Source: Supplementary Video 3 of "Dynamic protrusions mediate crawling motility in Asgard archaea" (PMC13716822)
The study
The authors set up oxygen-free live-cell microscopy of cultivated Asgard archaea, the closest known prokaryotic relatives of eukaryotes, and examine cell shape, behaviour on a surface and the role of the archaeal actin (Lokiactin).

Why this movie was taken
It is part of the basic description of Candidatus Lokiarchaeum ossiferum cells adhering to glass in sealed anaerobic flow chambers. The cells have a central cell body with thin protrusions. No stain or inhibitor is mentioned; contrast is purely optical. Three separate experiments are shown side by side: left and centre, phase contrast, 2 s per frame; right, differential interference contrast (DIC), 60 s per frame. Each panel has its own clock, so real time runs at different rates: the last frame reads 06:18 (min:s) left, 00:09:58 centre and 02:29:00 right (both apparently h:min:s, although labelled min). Panels may loop or hold. Scale bars 5 µm. The culture is an enrichment that also contains bacterial partners; other objects in view are not identified.

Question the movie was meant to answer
Do the protrusions of adherent cells change over time, and if so how, where and how fast?

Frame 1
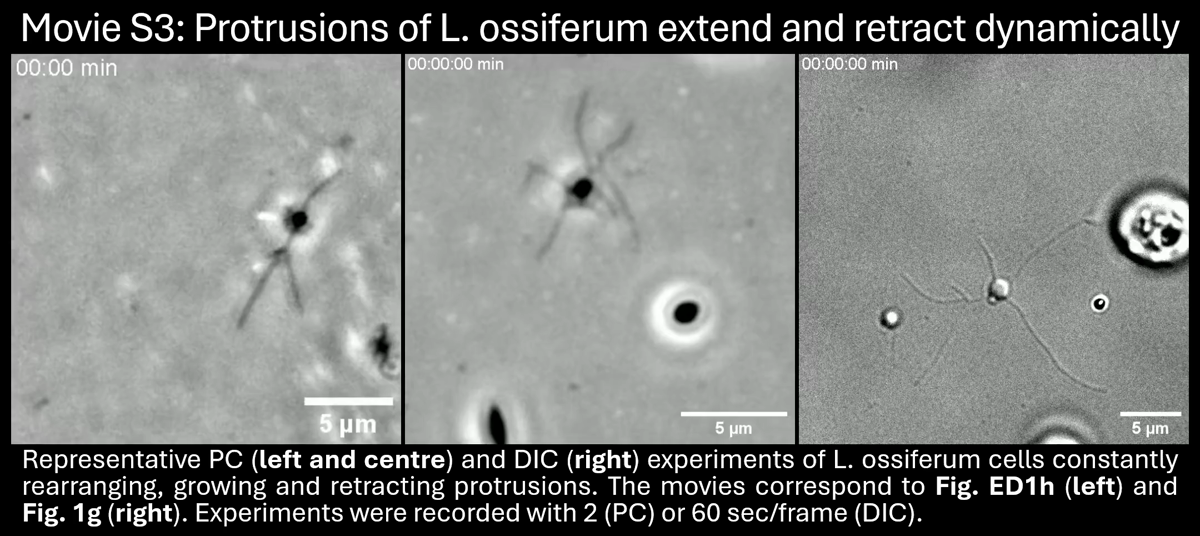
Each panel holds a Lokiarchaeum ossiferum cell, an Asgard archaeon whose small body, about 1 to 2 µm across, carries most of the cytoplasm and sends out thin, membrane-bound protrusions. In earlier cryo-electron tomography of this species, Lokiactin filaments ran through the cell body and protrusions, suggesting a scaffold that supports this shape. Asgard genomes also encode relatives of eukaryotic actin regulators such as profilin and gelsolin, so assembly and disassembly could be controlled, but unlabelled optics cannot show filaments here. The protrusions greatly enlarge the cell's surface and may help it hold the glass or contact partner microbes; that function is still a guess.

At the start, all three cells are already extended. The left cell has one process on one side and a pair on the other that diverges from a small thickening near the body. The centre cell radiates several processes of roughly 4 to 5 µm, and the right cell has longer, curved ones, the longest about 12 µm, with apparent branching on one side. Faint stretches may lie out of focus, off the glass. The movie asks whether these arms are fixed or remodelled, over seconds to minutes and over hours; one frame cannot tell.

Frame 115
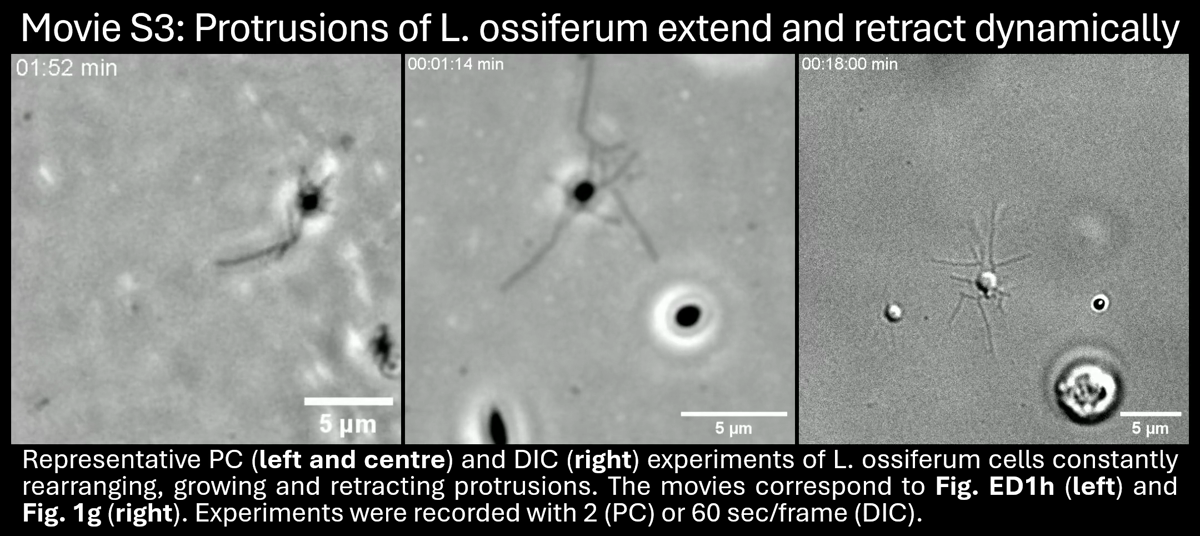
The cells are rebuilding their protrusions while their bodies remain nearly in place, so these arms are dynamic rather than fixed. In the centre cell, the lower-left arm lengthens from about 3.5 to 5.5 µm in 74 s, roughly 1.6 µm/min, while the upper one grows out of view and a short arm on the left fades. The left cell grows several short arms on one side, then shortens them to stubs; its opposite pair swings into a single sweeping bundle, and its body shifts about 1.5 µm.

The right cell extends its upper arm from about 4 to 15 µm in 6 min, and a second arm to the upper right reaches about 16 µm by 5 min. Its original 12 µm arm holds for 3 min, then drops to about 3 µm by 6 min. A left arm of over 11 µm vanishes between 16 and 17 min, and by 18 min many arms of at most 6–7 µm have replaced the few long ones, suggesting that membrane and scaffold are redistributed. The body steps just over 1 µm, mostly between 12 and 13 min.

Growth at this speed is compatible with Lokiactin polymerisation, but does not prove it. Loss could reflect retraction or lifting off the glass; at one frame per minute, faster steps are missed.

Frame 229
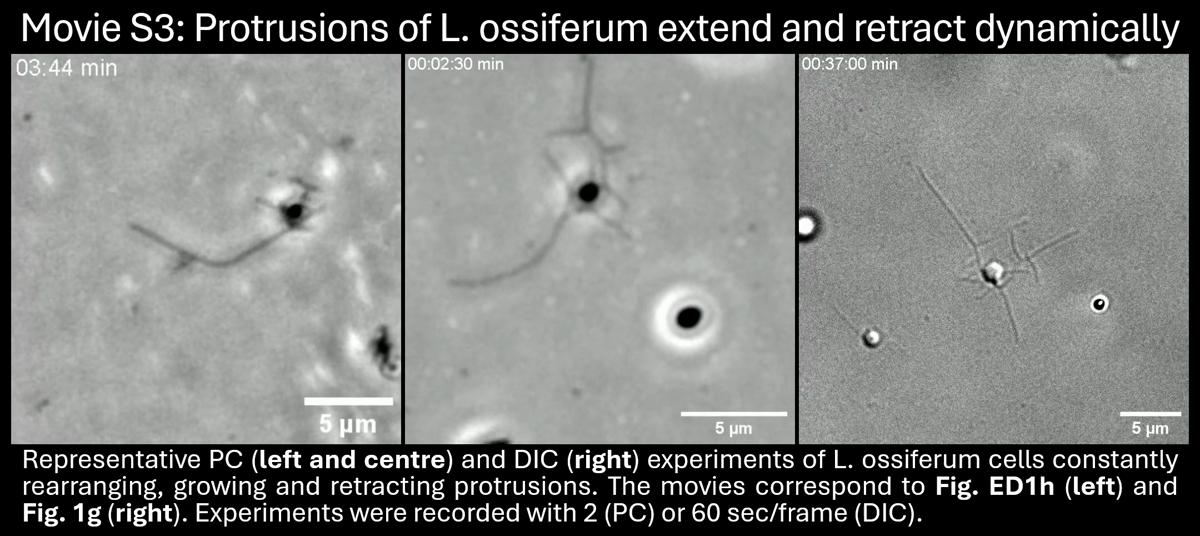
The cells are extending some protrusions while withdrawing others, so each arm seems to be controlled separately rather than the whole cell spreading or rounding up. In the centre cell, the long lower arm grows by about 2.5 µm in 76 s (about 2 µm/min) and its outer half bends. The lower-right arm holds near 4 µm until 02:16, then loses over 1 µm within 2 s and curls against its shorter neighbour, so it probably let go of the glass rather than withdrew.

The left cell's bundle lengthens from about 7 to 11 µm. A side spur moves outward along it, which could mean the shaft is being fed from its base, or that a second, thinner process is advancing alongside. The body then jumps over 1 µm toward this arm within 16 s, probably because tension pulls it as attachments on the far side give way.

In the right cell, the short-armed state was transient: a lower arm reaches about 10 µm by 21 min and is gone by 23. At 29–30 min an upper arm of about 12 µm and a new lower one of about 10 µm stand together, so one long arm need not exclude another. The upper one is mostly lost between 30 and 31 min; the lower then shrinks to 6–7 µm as an upper-left one grows to about 11 µm by 37 min. Arms may draw on a shared pool of membrane or Lokiactin, but that is a guess.

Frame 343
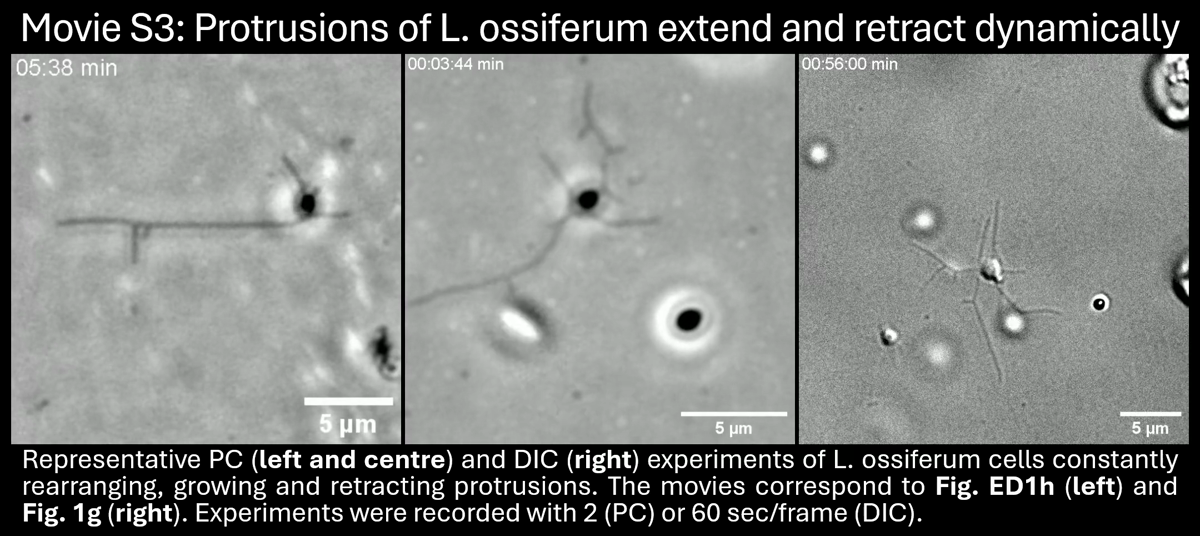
The cells are now concentrating extension into a few dominant arms while others shrink. The left cell's long arm grows from about 10 to 14 µm, mostly between 04:04 and 04:40, then straightens, probably because tension takes up its bend. Its side spurs turn over: near 04:22, and again near 04:52, a new spur sprouts farther from the body (the second about 2 µm beyond the first), while the older one slides or folds back toward the body and is gone within about 30 s. The spur nearest the tip therefore stays roughly 4 µm behind it partly by replacement, so it does not mark a fixed point of the shaft. Feeding at the base, growth at the tip and processes sliding along each other all remain possible.

The centre cell's lower arm adds at least 2 µm in 74 s and sprouts a small side branch near its middle, so branches can start along an existing shaft. Meanwhile its upper arm retracts into view and crumples.

The right cell loses its 11 µm arm by 40 min, then builds an upward one of about 16 µm by 46 min while a left arm grows to 9–11 µm by 47 min. Two long arms thus extend together, which argues against strict exchange. The upward arm falls from about 15 to 8 µm between 52 and 53 min and to 6 µm by 56 min, as several others regrow.

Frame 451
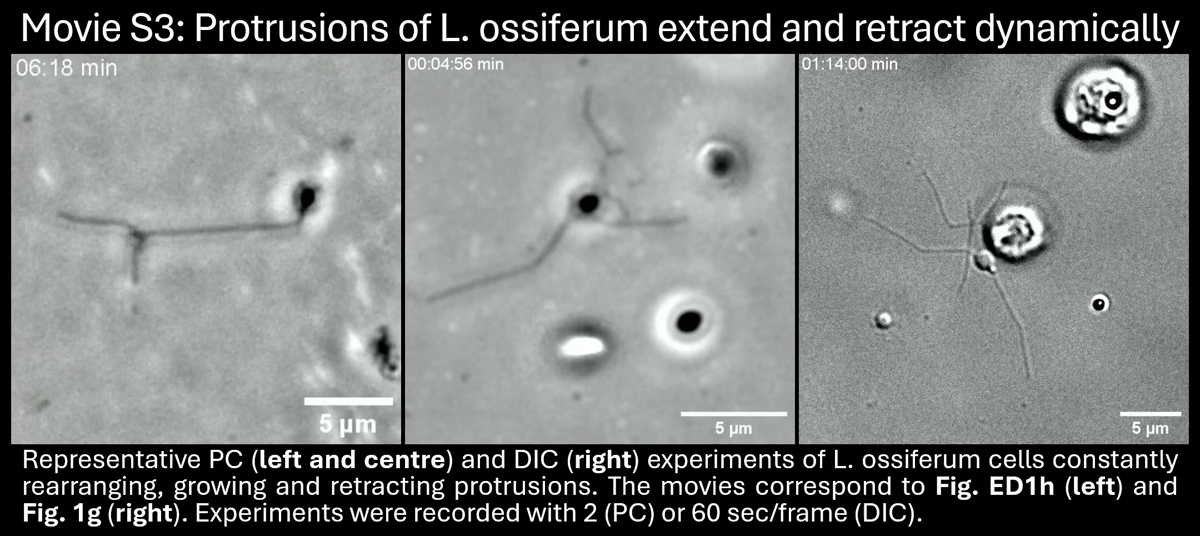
The cells keep trading arms. In the left cell, the two short arms beside the body shrink to stubs and disappear within 40 s, while the long arm holds at about 14 µm, so its extension has paused. The outer spur lengthens by about 1 µm, a second short spur beside it merges into the same joint, and the shaft kinks there, as expected if taut branches pull on one junction. This recording ends at 06:18, so its stillness afterwards is a held frame.

In the centre cell, short side branches project from the lower-left arm and vanish within about a minute. The arm then loses at least 1 µm, bringing its tip back into view, while the lower-right arm gains over 1 µm. At 04:50 and 04:54 a thin process stands clear at the base of the lower-left arm, then lies against it again within 2 s, so it can pivot.

The right cell passes through another short-armed state around 60–62 min, then extends several arms to 9–10 µm by 71–74 min, making this a recurring swing. The body shifts by about 1 µm between 70 and 73 min, toward its long left arms and before any frame shows the large drifting object touching it; by 74 min that object lies against or over the body. Pull by the arms is therefore at least as likely as a push.

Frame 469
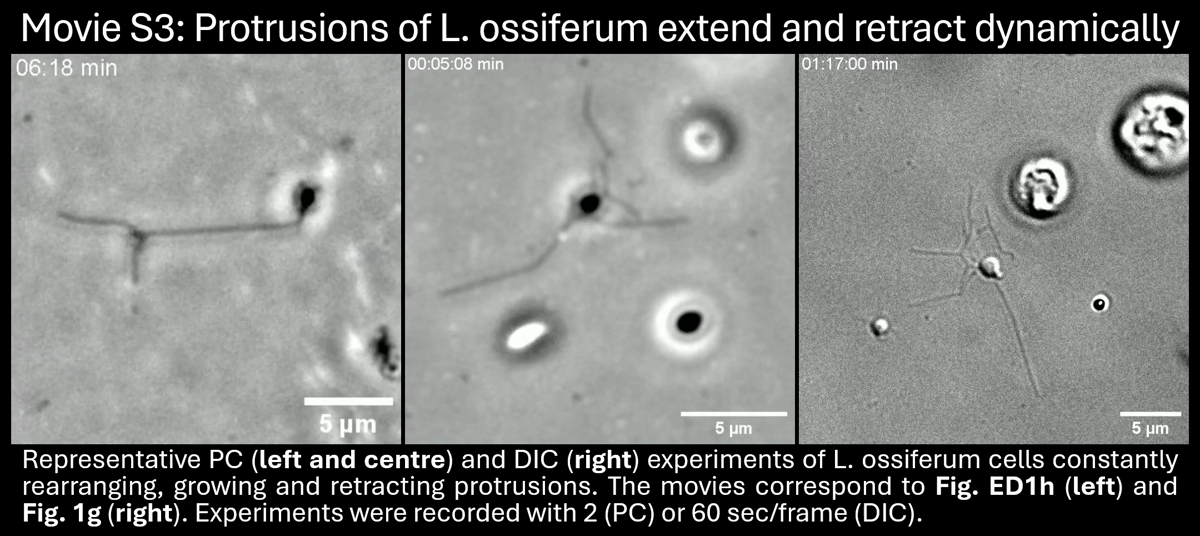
The right cell withdraws arms on one side while building others, so remodelling continues even as the bulky object leaves. Its left arm shortens by about 4 µm over 3 min, and the upper-left arm collapses to a short upright cluster, mostly in the last minute. Meanwhile a stub below them bends and sends its outer segment outward, reaching about 7 µm, and the downward arm gains roughly 1 µm and straightens, probably under tension. The object drifts several µm away without carrying the cell along; the body has moved only about 0.7 µm, so it is probably still anchored and the contact was passing. Some short arms on that side may simply have been uncovered.

In the centre cell, the lower-left arm's tip retreats by about 0.6 µm in 12 s, near 3 µm/min. At its base a second process bows off the shaft and rejoins it at 05:02–05:06, on the flank opposite to the one where it stood clear at 04:50, so two processes lie together here and one can swing around the other. The cell's other arms hold, so the withdrawal at the tip is local. The ended left recording adds nothing.

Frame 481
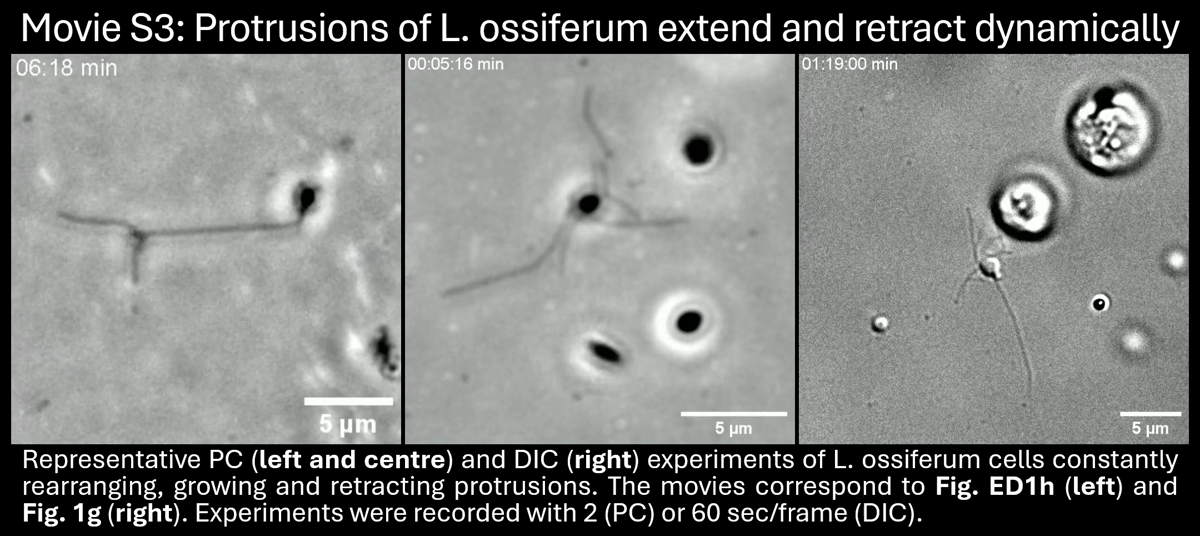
The right cell now dismantles most of its left-side arms. The horizontal one, over 6 µm, is gone within 1 min, and the lower-left one, which had been extending, falls from about 7 to 4 µm by 79 min. The downward arm keeps its roughly 11 µm length but bows, so it has probably lost tension as the cell's pull is rebalanced. Retraction and lifting off the glass remain indistinguishable. The bulky object is back close to the body, so its departure was temporary; whether it affected the arms is unclear.

In the centre cell, the second process, about 3 µm long, again stands clear of the base of the lower-left arm at 05:14–05:16, on the side where it stood at 04:50–04:54. A passing rod, perhaps a bacterial partner, lies against the arm at 05:10–05:12, just before. It may have nudged the process free, but at 04:54 the process stood clear with the rod several µm away and at 05:02–05:06 it bowed off the other flank, so contact is not needed. The main arm's tip stays put, so its withdrawal has paused.

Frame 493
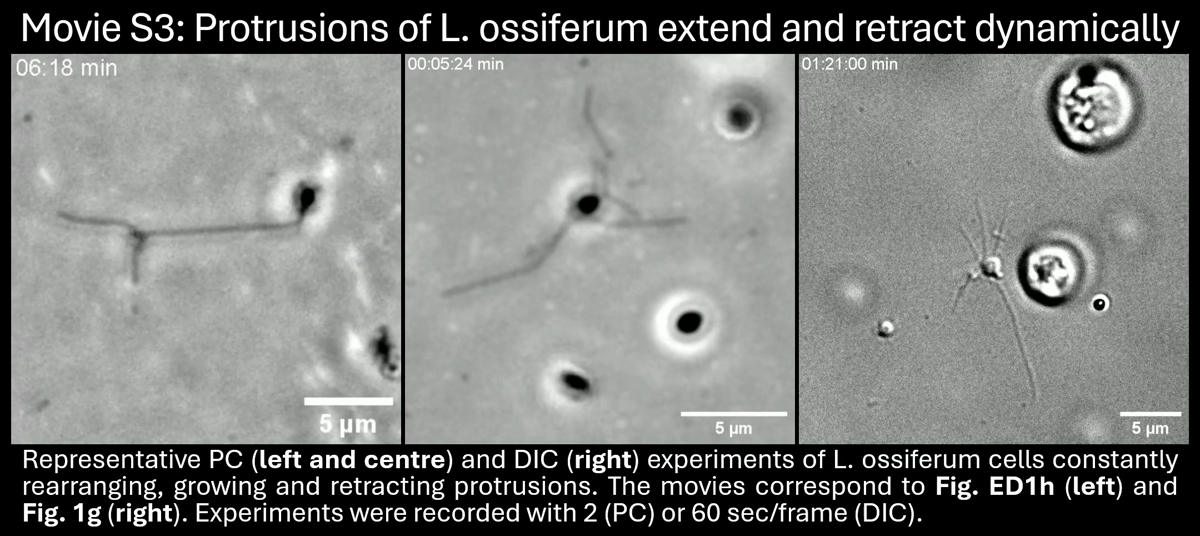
The centre cell's newly separated process swings back against the lower-left arm within about 2 s. Withdrawing its 3 µm length that fast would need roughly 90 µm/min, far above any retraction measured here, so it most likely pivoted as a flexible, poorly attached filament or left focus. The shaft near its bend looks thicker by 05:24, as if the two lie together again. This reversal weakens the idea that the passing rod peeled it off; thermal motion or flow could suffice. The other arms hold.

The right cell fans out several upward arms of about 4–6 µm, including one on the upper left that gains a few µm within 2 min. The object has slid around to its right, so arms nearest it may only have been uncovered. The body stays put, supporting firm anchorage. A small swelling appears at the base of the lower-left arm, perhaps membrane gathering there or a stuck particle, while the downward arm keeps its length near 11 µm.

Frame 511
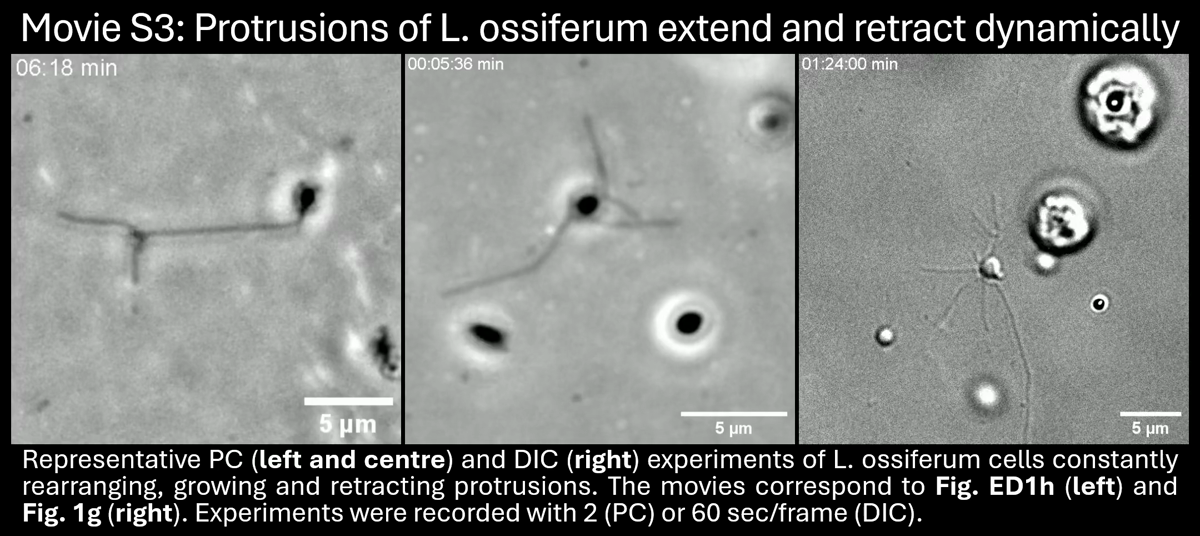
The centre cell shows that some of its processes are flexible arms whose movement need not mean growth. A process, probably the one that folded onto the lower-left arm, lies along that arm's upper flank at 05:24–05:26, swings out on that side at 05:28, curved and 2–3 µm long, and is gone by 05:30. Having stood on the opposite flank 12 s earlier, it most likely pivots around its base, and with the rod several µm away, peeling is not needed. The upper arm's tip drops about 1 µm toward the body in roughly 2 s (about 30 µm/min), then its kink straightens. That is too abrupt for the slow withdrawal seen so far, so an attachment probably gave way and the shaft recoiled. The lower-right arm loses about 0.5 µm in 12 s, nearer the usual pace.

The right cell redirects extension: its downward arm lengthens from about 11 to at least 14 µm and leaves view, while new left and lower arms reach 5–6 µm and several upper ones vanish. The new left arms arise away from the receding object, so uncovering cannot explain them. The basal swelling disappears as they form, perhaps as its membrane is used.

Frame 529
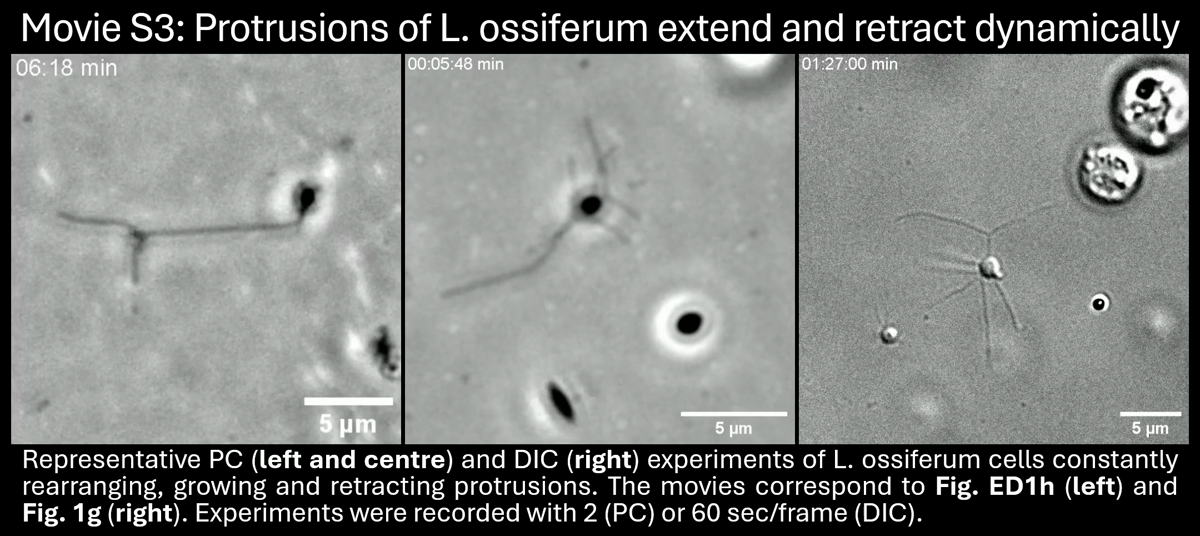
The right cell shifts its reach from its longest downward arm to a second lower arm and a forked arm above the body. The downward arm falls from at least 14 µm at 85 min to about 9 at 86 min and 6 at 87 min, while its neighbour, pointing straight down, lengthens from about 5 µm at 84 min to 8 by 87 (near 1 µm/min). Meanwhile the fork's branches lengthen from a few µm to roughly 8 and 6 µm. Its junction stays about 3 µm from the body, so this extension probably happens beyond the junction, though two bundled processes sliding past each other could look similar. The stem also straightens as one branch swings across to form a Y, as expected if tension balances at the junction. Opposite changes again fit a shared pool, but neighbours moving oppositely also fit control within each arm.

In the centre cell, the lower-right arm slips slightly from about 4 µm, then swings down and drops to near 2.5 µm within 4 s (05:44–05:48). That suggests that its tip let go, rather than ordinary withdrawal. A 2 µm process appears beside the upper arm and persists, while the lower-left tip holds.

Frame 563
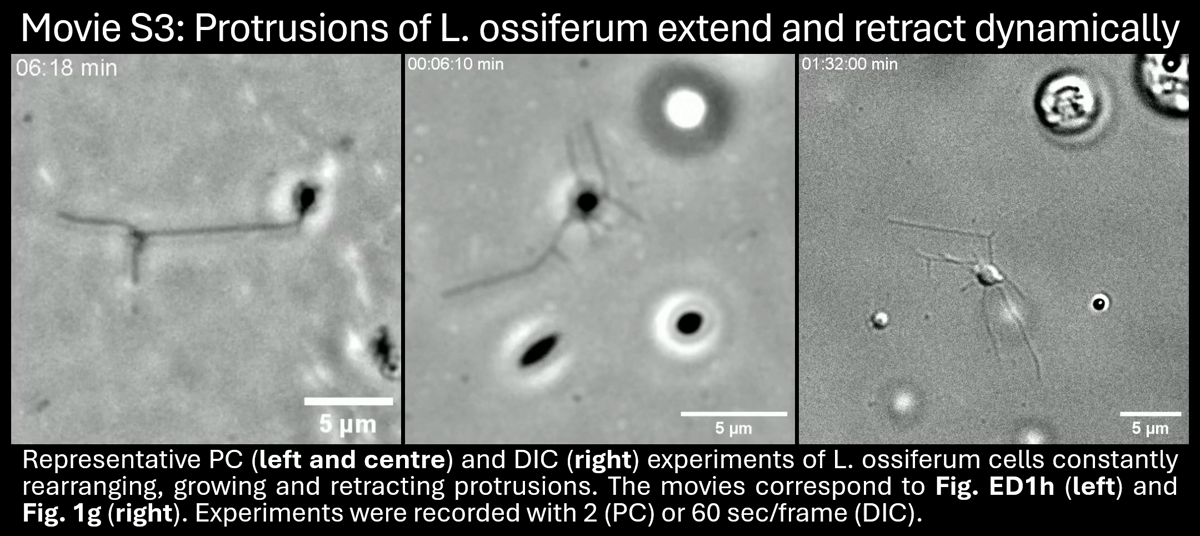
The right cell loses one branch of its fork and collapses its fan of left arms into a single branched arm. The fork's right branch reaches about 7 µm at 88 min, curves back to roughly 5 µm by 89 and is a mere stub from 90 min, while the left one holds at 8–9 µm and straightens. The shaft still bends sharply at the old junction, so a balance between two pulling branches no longer explains it; the site is probably stuck to the glass, or the shaft is stiff there. The fan may have zipped together rather than retracted. Below, the straight-down arm keeps growing, from about 8 µm at 87 min to 11 by 89 and 12 by 90, then drops to 7–8 µm by 92. Its shortened neighbour, meanwhile, regrows from about 6 µm to 9–10 µm. The two lower arms have thus swapped lengths again.

In the centre cell, the process beside the upper arm grows steadily from about 2 to 3.5 µm in 22 s (about 3 µm/min), favouring true extension over pivoting. A short branch sprouts from the lower-left arm, whose tip holds.

